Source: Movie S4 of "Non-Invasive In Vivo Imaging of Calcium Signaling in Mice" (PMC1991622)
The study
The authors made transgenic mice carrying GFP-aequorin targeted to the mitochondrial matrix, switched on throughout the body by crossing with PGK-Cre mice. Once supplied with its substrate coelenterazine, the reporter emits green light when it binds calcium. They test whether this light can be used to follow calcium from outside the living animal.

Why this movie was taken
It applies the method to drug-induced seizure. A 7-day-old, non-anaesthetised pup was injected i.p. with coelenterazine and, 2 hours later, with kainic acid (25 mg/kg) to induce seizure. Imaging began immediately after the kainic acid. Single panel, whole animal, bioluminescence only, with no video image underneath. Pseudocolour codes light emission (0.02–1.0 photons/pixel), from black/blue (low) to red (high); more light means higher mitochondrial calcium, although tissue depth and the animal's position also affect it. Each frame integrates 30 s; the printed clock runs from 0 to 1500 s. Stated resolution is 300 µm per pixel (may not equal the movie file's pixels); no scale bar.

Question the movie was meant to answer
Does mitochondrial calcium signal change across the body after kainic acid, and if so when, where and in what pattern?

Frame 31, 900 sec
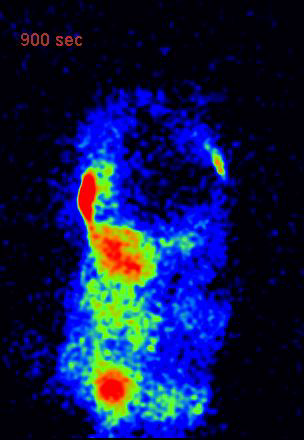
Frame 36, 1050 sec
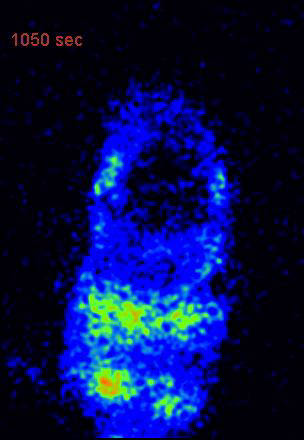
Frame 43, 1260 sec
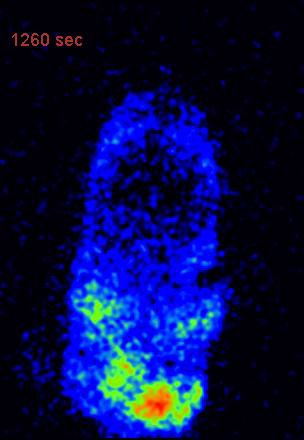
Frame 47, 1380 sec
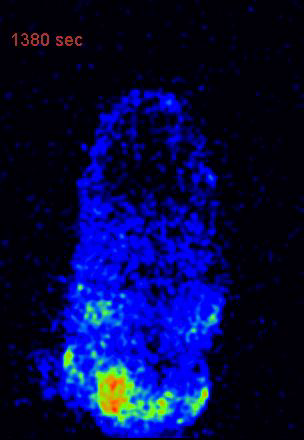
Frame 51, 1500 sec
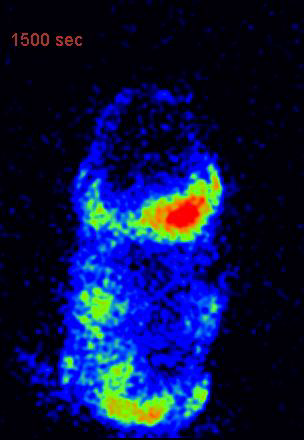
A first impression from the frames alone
A near-generalised bilateral event is followed by about four minutes of front-end quiet, then an abrupt flare. Seen: earlier notes record a broad head band at 1170 s. At 1200 s both sides of the head, both shoulders, trunk and hindquarters emit together, one of the most bilateral patterns in the movie. By 1230 s most of this has collapsed, and from 1260 to 1440 s the head and shoulders stay weak, apart from a small snout focus, while the hindquarters remain strong. The shoulder-neck flares strongly at 1500 s. Inference: this resembles one generalised seizure sweeping from the head backwards, followed by post-ictal depression of forelimb and facial output while caudal circuits keep firing. The late flare shows that the shoulder tissue had not used up its aequorin. The sequence occurs once, so chance order or a pose change remains possible.

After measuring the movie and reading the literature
Seizing pup's front returns to prior low glow
In one mouse pup given a seizure drug, the head and shoulders lit up for about a minute and then returned to roughly the low glow they had shown for three minutes before, which is weak evidence for after-seizure exhaustion; the paper already plots the head flashes.

There is one late burst, in one pup, with no EEG, EMG or video. Whether it was a generalised seizure that left the front depressed therefore cannot be tested directly.

The burst is real. Head light rises from 0.066 to 0.159 and 0.157 at 1170 and 1200 s, and shoulder light doubles at 1200 s. Both fall at 1230 s, and the shoulder flares to 0.320 at 1500 s. There are no repeated frames, and no saturation during the event.

It was not whole-body: 2 of 4 regions rose. The hindquarters were low and the trunk not raised. Symmetry at 1200 s was ordinary, and 810 s was as even along the body. The outline broadened at 1200 s, suggesting movement.

The front was already quiet beforehand. Shoulder light had dropped by about 960 s and averaged 0.130 before and 0.120 after; front-to-back ratio was 0.373 and 0.345. Nor was the front silent: both regions stayed far above their level in the first five minutes.

Some measurements favour the first reader. Head light fell to 0.69 of its earlier level, with 6 of 8 frames below the earlier minimum; shoulders undershot at 1230-1260 s; and 2 of 2 front epochs that ended were followed by a lower front. However, the trunk dimmed equally (8 of 8 frames), and a burst that ends must be followed by less light.

The paper's Fig 7 helps. Its panels resemble movie frames at an offset of about 670 s, and its trunk spikes fit best at 665 s; 0 of 41 shifted controls did as well, although four head spikes preferred 685-695 s. On that inferred alignment, Fig 7B plots the head flashes near 1867 and 1913 s, and Fig 7C has trunk spikes on both sides of the first. Thirty-second frames may pool separate flashes, so one sweep is not required.

A head-then-shoulder order does occur in Movie S5 (1 of 1 usable), but there the trunk was active first and the whole body fades afterwards. Fig 6C,D shows head-to-rump order without kainate. The authors say this construct cannot detect brain peaks in vivo.

My reading, inferred, is a brief burst within recurrent activity, then return to roughly the earlier low front state. Post-ictal depression is unlikely but not excluded. The nearest paper opened is the source itself; only the front-quiet description and last flare are left as new. Related papers report post-seizure weakness and kainate calcium waves.

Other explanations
(a) Generalised seizure with post-ictal depression of front output: about 10%. For: head below its earlier level; shoulder undershoot; late recovery; 2 of 2 ended front epochs followed by lower front light, with back light unchanged after the first (back 0.29-0.32 before, 0.29-0.33 after). Against: shoulders were low before the late event; trunk dimmed as much as head; hind was low during it; S5 fading is body-wide. The authors state that the construct cannot detect brain calcium peaks in vivo, so this light cannot show cortical seizure or suppression. Deciding test (EEG, EMG, several pups) cannot be run.
(b) Pose or movement as main cause: about 10%. For: outline 154 px wide at 1200 s against 119-138 px in the other frames from 960 s; midline moved from 163 to 146 px between 1170 and 1410 s. Against: head top stable, outline always present.
(c) Local aequorin depletion as main cause: about 7%. For: smooth head decay with parallel trunk fall. Against: shoulder flare to 0.320 at 1500 s, which does not settle the head.
(d) Ordinary coordinated movement: Fig 6C,D shows a head-to-rump sequence over seconds in a newborn without kainate. Explains the order, not the quiet; overlaps with the best explanation.
(e) Noise or display artefact: under 2%; head doubled in two successive frames without saturation.

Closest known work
Nearest: PMC1991622 (source, opened). Same experiment: head and trunk flashes plotted, body-wide waves reported. Left as new: only the description of a low front before and after one late burst, and the shoulder flare at 1500 s.
PMC4770289 (opened, passages): kainate in freely behaving mice, hippocampal calcium flashes then a spreading wave, usually before convulsions. Same drug; differs in age, brain cells only, with EEG.
PMC5154758 (opened, passages): post-seizure motor weakness in rats linked to hypoxia lasting over an hour. Same idea; differs in time scale, age and method.
PMC6680393 (opened, passages): motor phases after kainate in 10-day rats; no calcium; no front-versus-back quiet in passages read.
PMC3092744 (opened): red aequorin mice; no match for seizure or kainic.
PMC13607438 (abstract only): spreading depolarisation proposed for suppression after generalised seizures.
No front-only calcium quiet was found in 7 searches of titles and abstracts.

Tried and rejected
Symmetry and evenness as tests of a unique generalised event: 1200 s not exceptional in symmetry, second in evenness. 'Broad event predicts front quiet': front was lower afterwards for 8 of 8 broad frames, but these form only 2 runs (750-900 and 1200-1230 s), so the count is 2 of 2, and bursts that end give this by construction; it mildly favours the first reader. Row shifts did not change results. Saturation and repeated frames: no concern for the event. Fig 7 matching: trunk worked, head alone gave a 15-25 s later offset from four spikes. S5 as replicate: order repeats, front-only quiet does not. S3 not usable. Could not be run: EEG, EMG, video, further pups, order within a 30 s frame, depletion control. Limits: values are not photons; neck and forelimb not separated.

